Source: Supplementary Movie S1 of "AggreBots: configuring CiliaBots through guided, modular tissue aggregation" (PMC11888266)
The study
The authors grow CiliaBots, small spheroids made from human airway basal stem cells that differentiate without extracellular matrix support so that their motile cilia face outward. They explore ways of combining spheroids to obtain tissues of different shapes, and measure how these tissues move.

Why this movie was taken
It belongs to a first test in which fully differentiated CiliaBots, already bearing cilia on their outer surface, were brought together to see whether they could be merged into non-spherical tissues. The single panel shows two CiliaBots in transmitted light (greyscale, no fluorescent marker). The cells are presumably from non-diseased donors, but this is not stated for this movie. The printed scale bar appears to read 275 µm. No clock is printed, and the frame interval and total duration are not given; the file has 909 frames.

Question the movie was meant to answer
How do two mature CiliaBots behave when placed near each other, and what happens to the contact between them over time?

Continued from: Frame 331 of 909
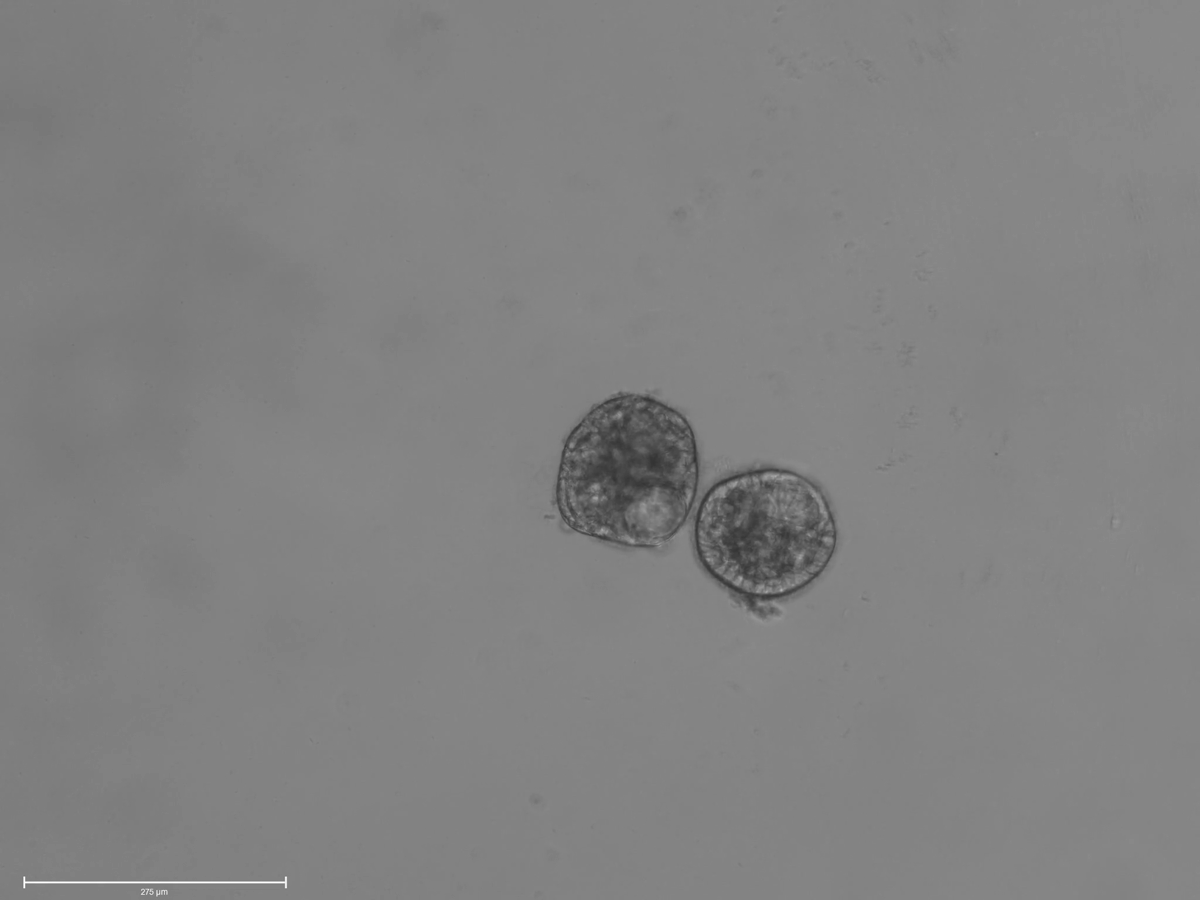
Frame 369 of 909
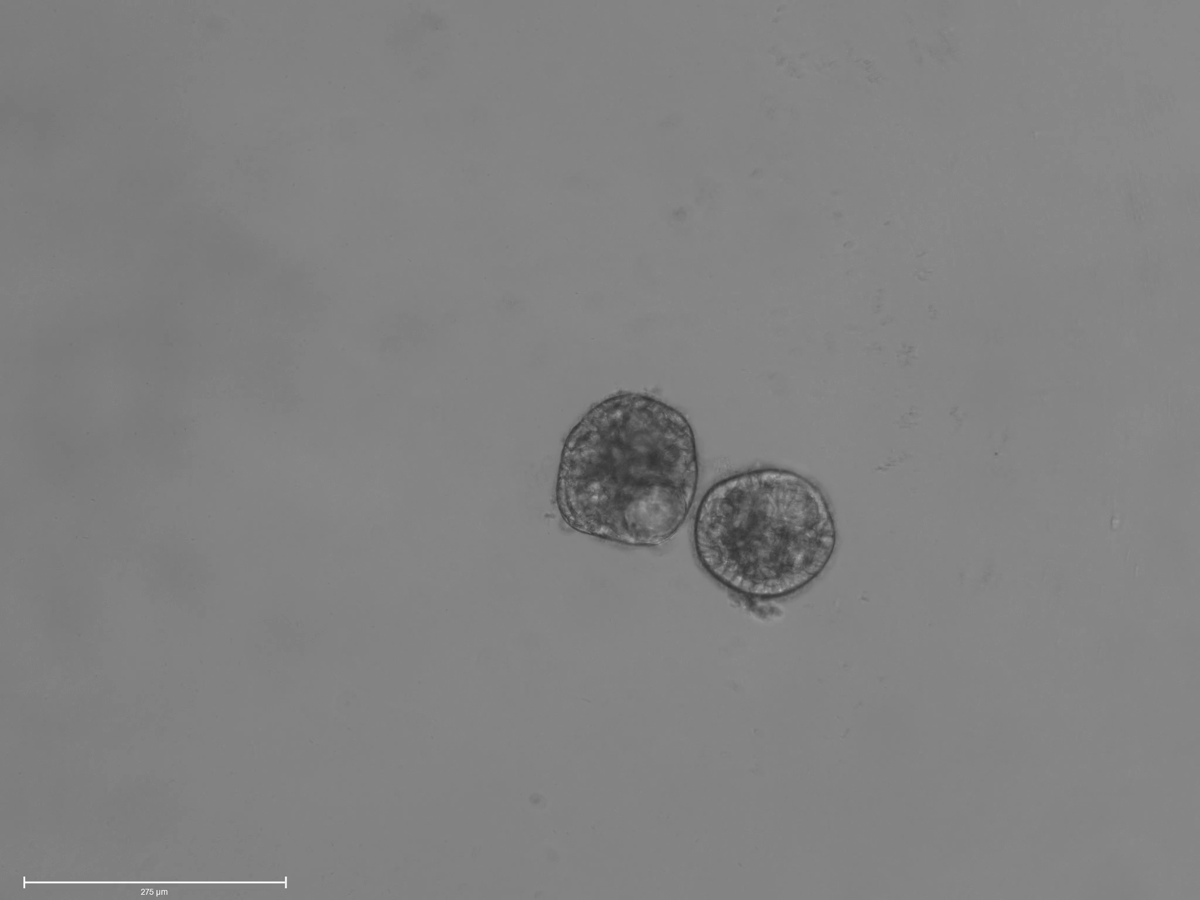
The CiliaBots pump the medium around them while their bodies barely move. A particle approaching the rounder spheroid's outer flank speeds up as it nears the tissue, and another leaves the cavity-bearing spheroid's lower corner, next to a fringe patch that flickers rhythmically. Acceleration toward one surface and departure from another are hard to explain by a general current, and point to cilia drawing fluid in and pushing it away.

Each body shifts by only about 0.3 µm, in opposite directions along the near-contact, so the slow sideways slip edges on. The two still tremble in step along the line joining them, so the coupling between them persists in that direction only.

Neither epithelium rolls. At the near-contact, each still has its own curved edge and no neck has formed, giving no sign that cells are building junctions or pulling the surfaces together.

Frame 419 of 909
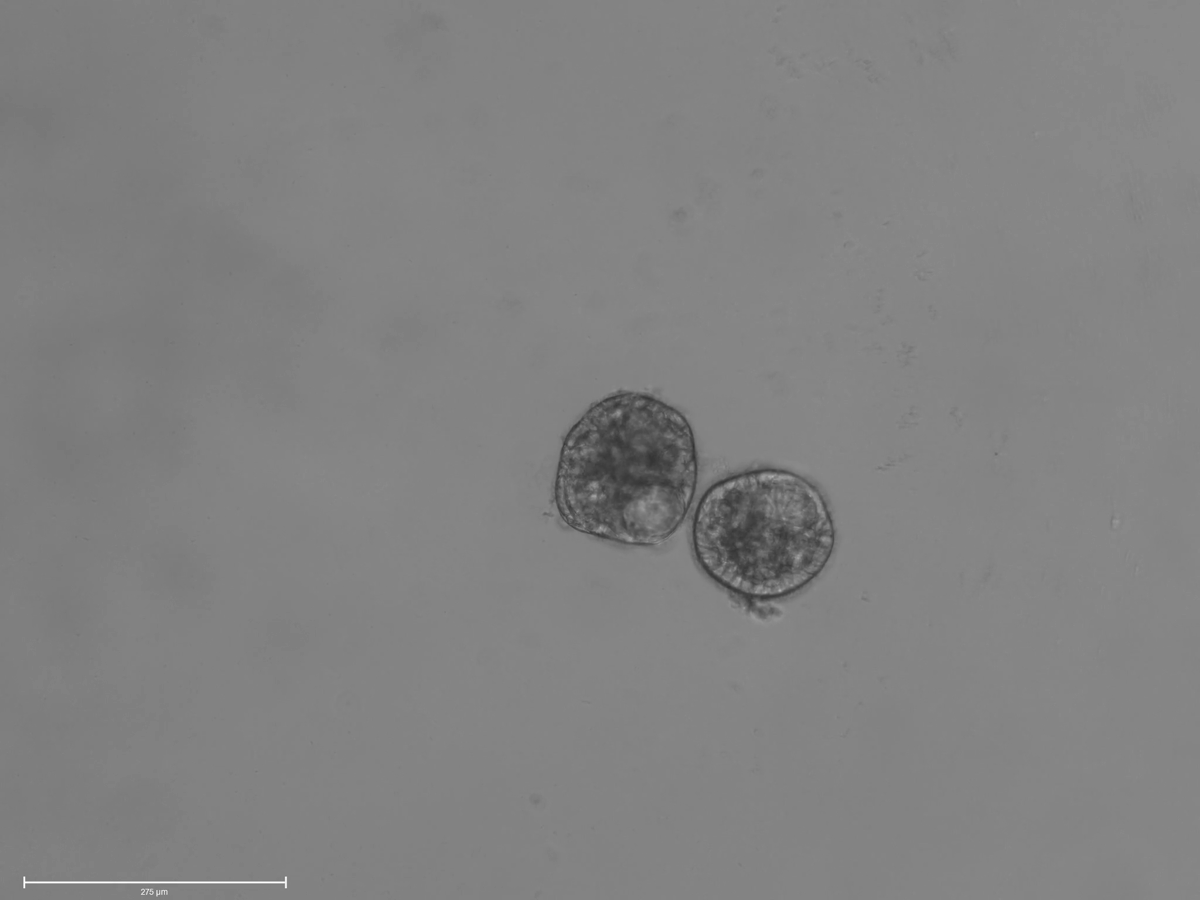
The rounder CiliaBot's surface draws in the particle that has been approaching it: the particle speeds up over its last 20–30 µm and reaches the fringe, close to frame 410. It had drifted several times more slowly when farther away, so the pull comes from the tissue's own ciliary flow. The particle that left the cavity-bearing spheroid's lower corner keeps moving outward.

Both bodies shift together by about a micrometre toward the cavity-bearing spheroid's far side, while specks on the dish stay put. The rounder one moves slightly more, and its clump follows only partly. This shared shift fits a push passed along the line joining the tissues, through touching coats, mucus or trapped fluid. The two turn by about half a degree in opposite senses, so no rigid bond links them.

Each spheroid keeps its curved edge at the near-contact. No cells visibly spread across it, and no neck forms that would suggest adhesion and tissue tension.

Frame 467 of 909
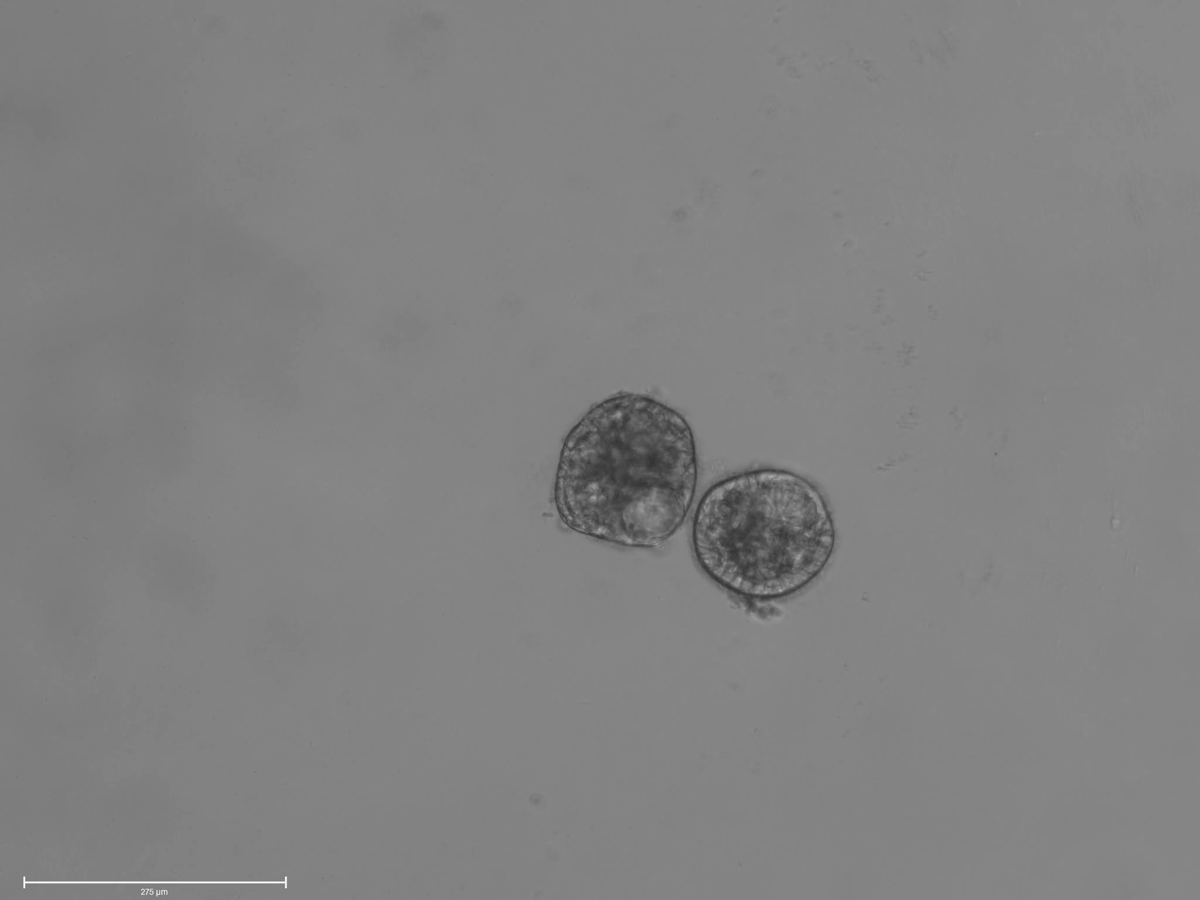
The cavity-bearing CiliaBot slides back about a micrometre, away from its tufted end, while the rounder one moves less than half as far. As before, the bodies slip sideways past each other without changing the roughly 11 µm between their edges. The near-contact therefore resists or transmits movement along the line joining the tissues, but little across it, as a slippery cushion of cilia, mucus or fluid would.

Particles show that both ciliary surfaces remain active. Further material is drawn to the rounder one's outer flank, and a particle continues away from the cavity-bearing one's lower corner. The tufts change outline slightly in the stirred fluid.

Neither epithelium has rolled. Both curved edges persist at the near-contact without flattening or a neck, so the cells show no sign of giving up their separate apical surfaces, within a recording that may be too short for fusion.

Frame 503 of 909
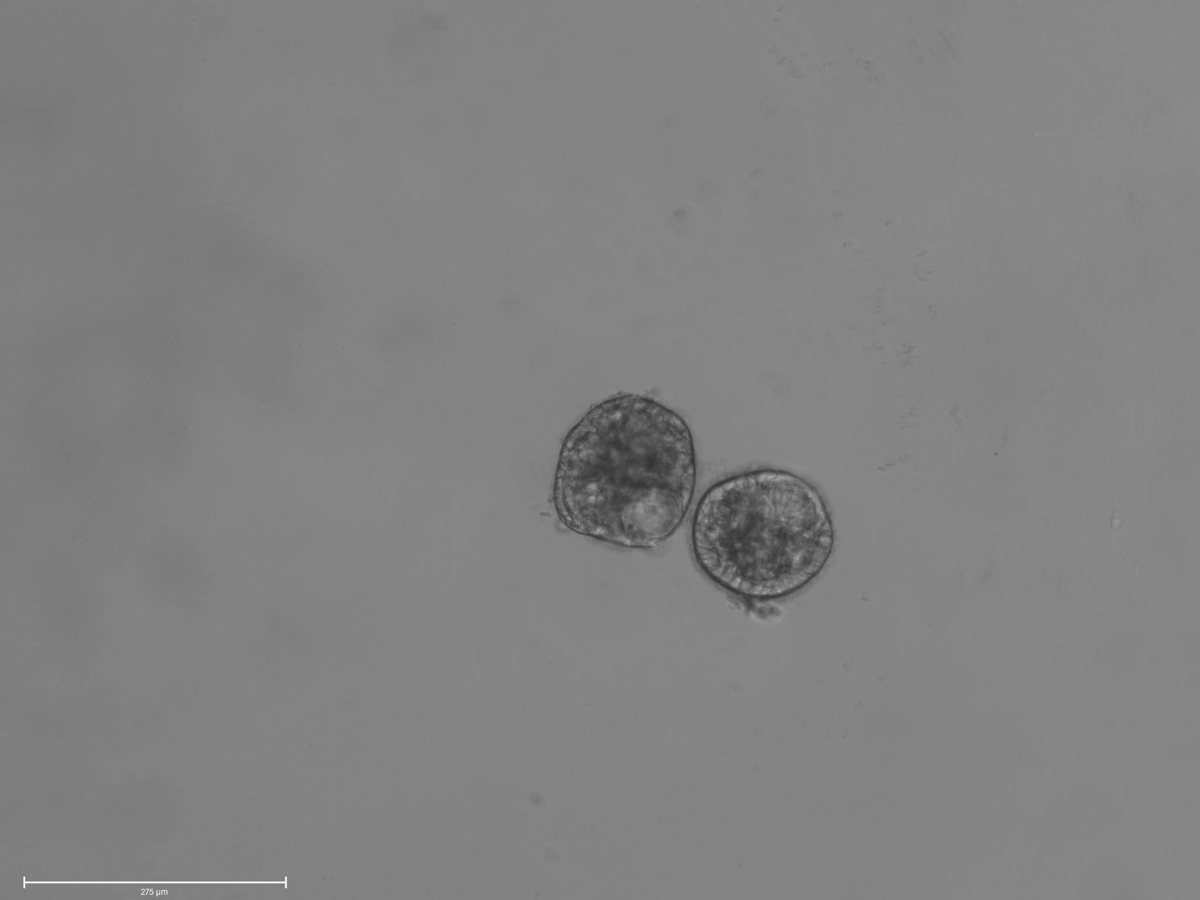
Late in this interval the two CiliaBots step together by about 1.2 µm toward the cavity-bearing spheroid's far side, and that spheroid begins to turn, while specks on the dish stay put. A sudden shared step suggests that a force on one tissue is handed to the other through the near-contact, or that flow pushes both. Ciliary thrust that briefly becomes unbalanced could do either.

The rounder body moves without its clump's free end, so the clump is loosely linked to the epithelium or rests on the dish. Over the movie so far this spheroid has crept more than 5 µm from its starting place.

Both epithelia keep their curved edges and no neck forms. The cells therefore show no visible step from lying close together to sharing a tissue boundary, although junctions too small to resolve here cannot be excluded.

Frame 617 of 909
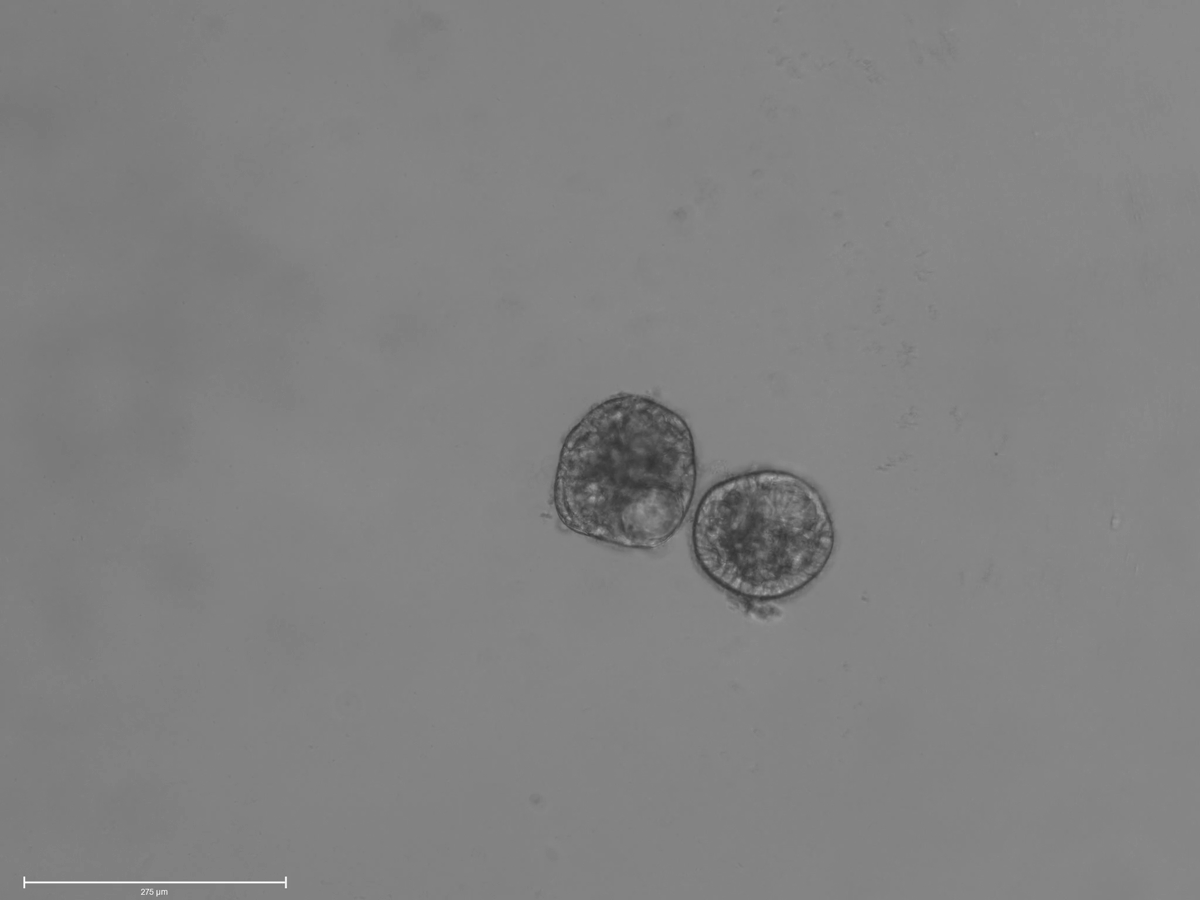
The CiliaBots remain an unmerged pair that moves without swimming away. Both bodies swing back by just under a micrometre from the cavity-bearing spheroid's far side, partly undoing their last shared step. The cavity-bearing spheroid first turns a little farther, then settles.

Two-thirds of the way through, small movements have nevertheless added up. The rounder spheroid lies some 5–6 µm from its start, and the cavity-bearing one has turned by about 3°. Ciliary thrust and torque are thus nearly, but not fully, balanced or resisted, perhaps by mucus or contact with the dish. Another particle is drawn to the rounder one's outer flank, and one still recedes from its neighbour's lower corner, so the pumping goes on.

The near-contact shows no trend toward joining. The rounder tissue has slid about 5 µm sideways along its neighbour while the edges stay about 11 µm apart. This fits beating surfaces that let the tissues slip past each other, but cannot show that mature CiliaBots are unable to fuse.

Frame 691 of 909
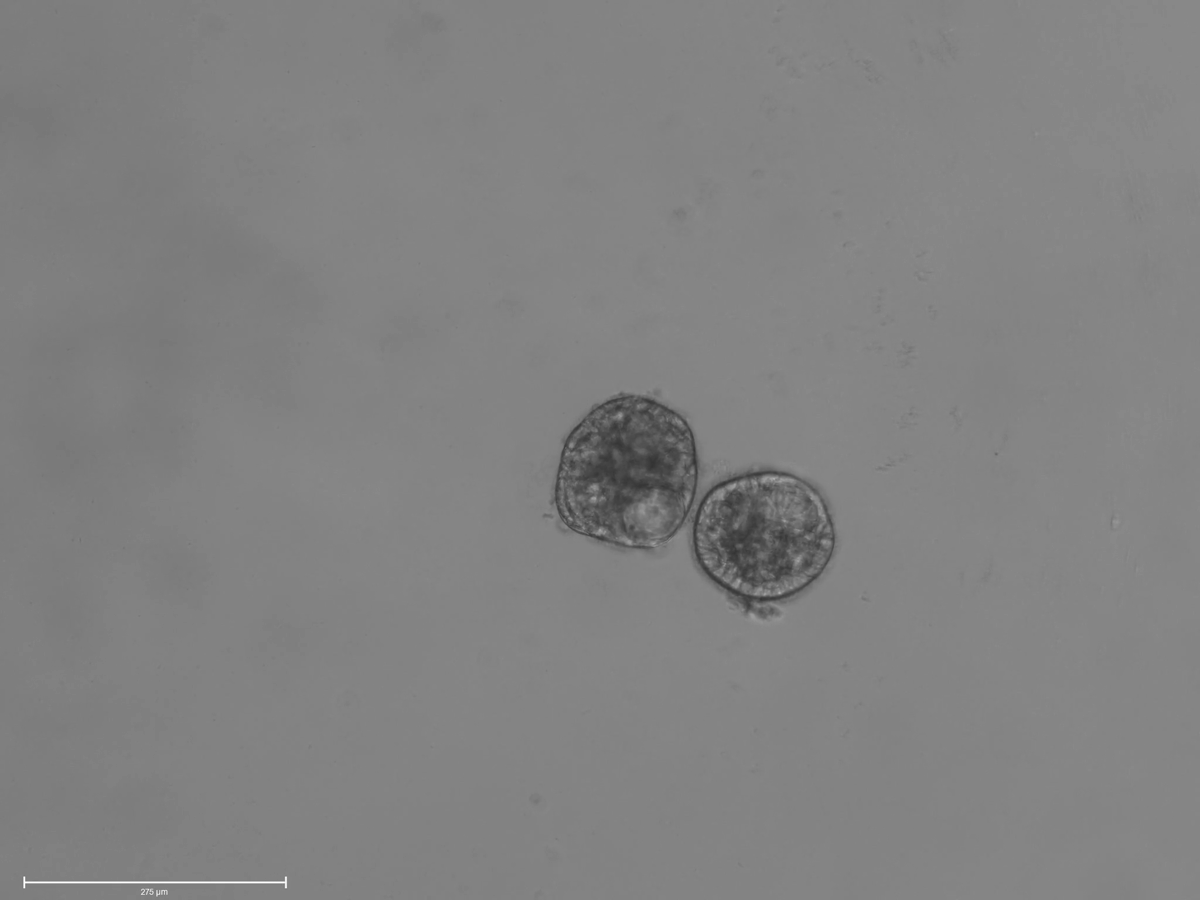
The rounder CiliaBot turns by about one degree where it lies, the clearest change in an otherwise resting pair. Both bodies shift by well under a micrometre toward the rounder one's far side, while the specks hold still. A small turn with so little travel fits unequal ciliary patches exerting a weak torque, partly resisted by the dish, mucus or the neighbour. The clump's free end shifts by about a micrometre, so the mucus or shed cells there are stirred too.

The pale cavity shows somewhat more small dark grains than before. These could be shed cells or mucus in a fluid-filled lumen, but a small change in focus or tilt would look the same, so this is not evidence of flow inside.

At the near-contact, each epithelium keeps its own curved edge and no neck forms. The cells show no visible spreading or tension-driven rounding into one tissue.

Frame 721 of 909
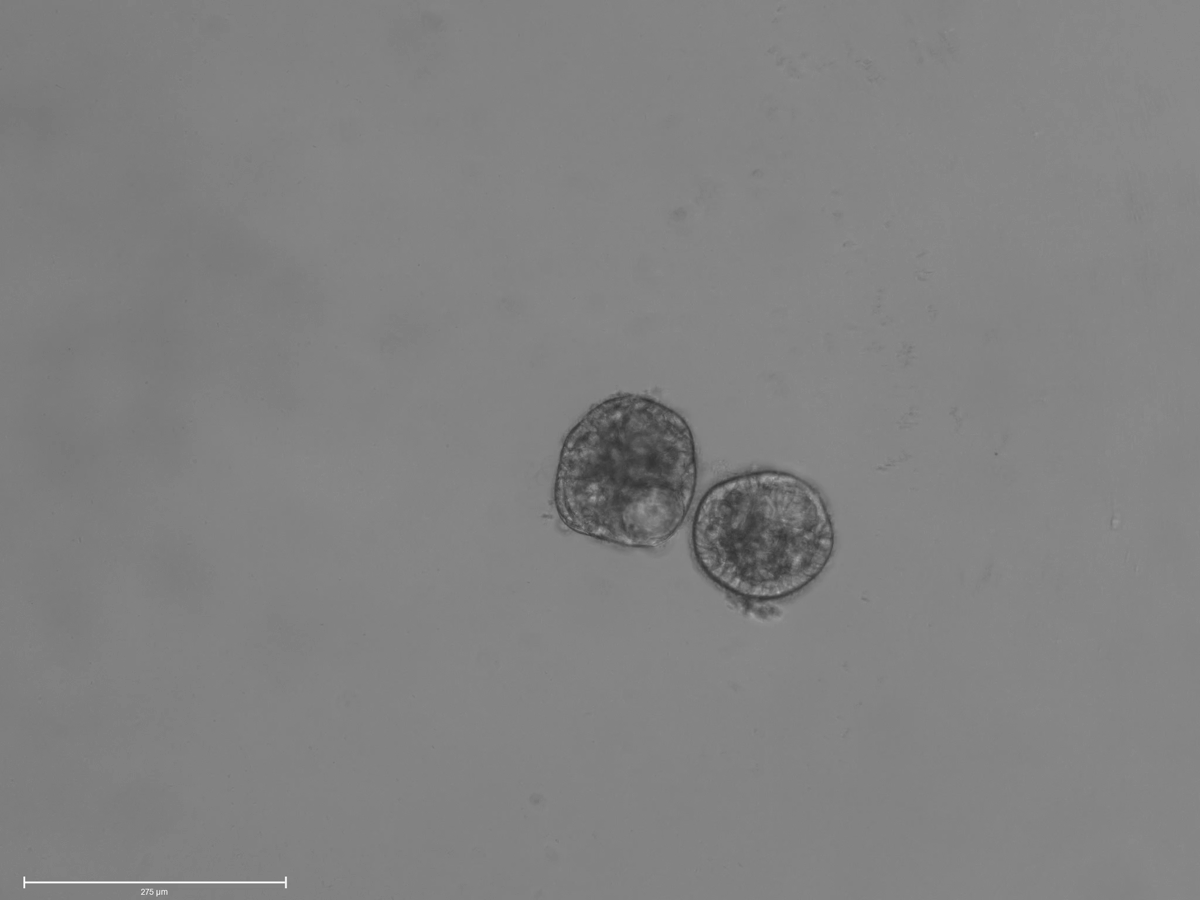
The two CiliaBots hardly move: each shifts by about 0.3 µm and neither turns by more than a third of a degree. Their cilia have not stopped, because the fringe patches keep their rhythmic flicker and the bodies go on trembling together along the line joining them. The pushes therefore nearly cancel for now, or are resisted by mucus, the dish or the neighbour.

The dark grains in the cavity are still there. Their persistence suits a slow change in focus or tilt, or material that has settled in the lumen, and does not separate these.

At the near-contact, each epithelium keeps its own curved edge about 11 µm from the other with no neck, so the cells give no visible sign of spreading across or of adhesion pulling the two surfaces together.

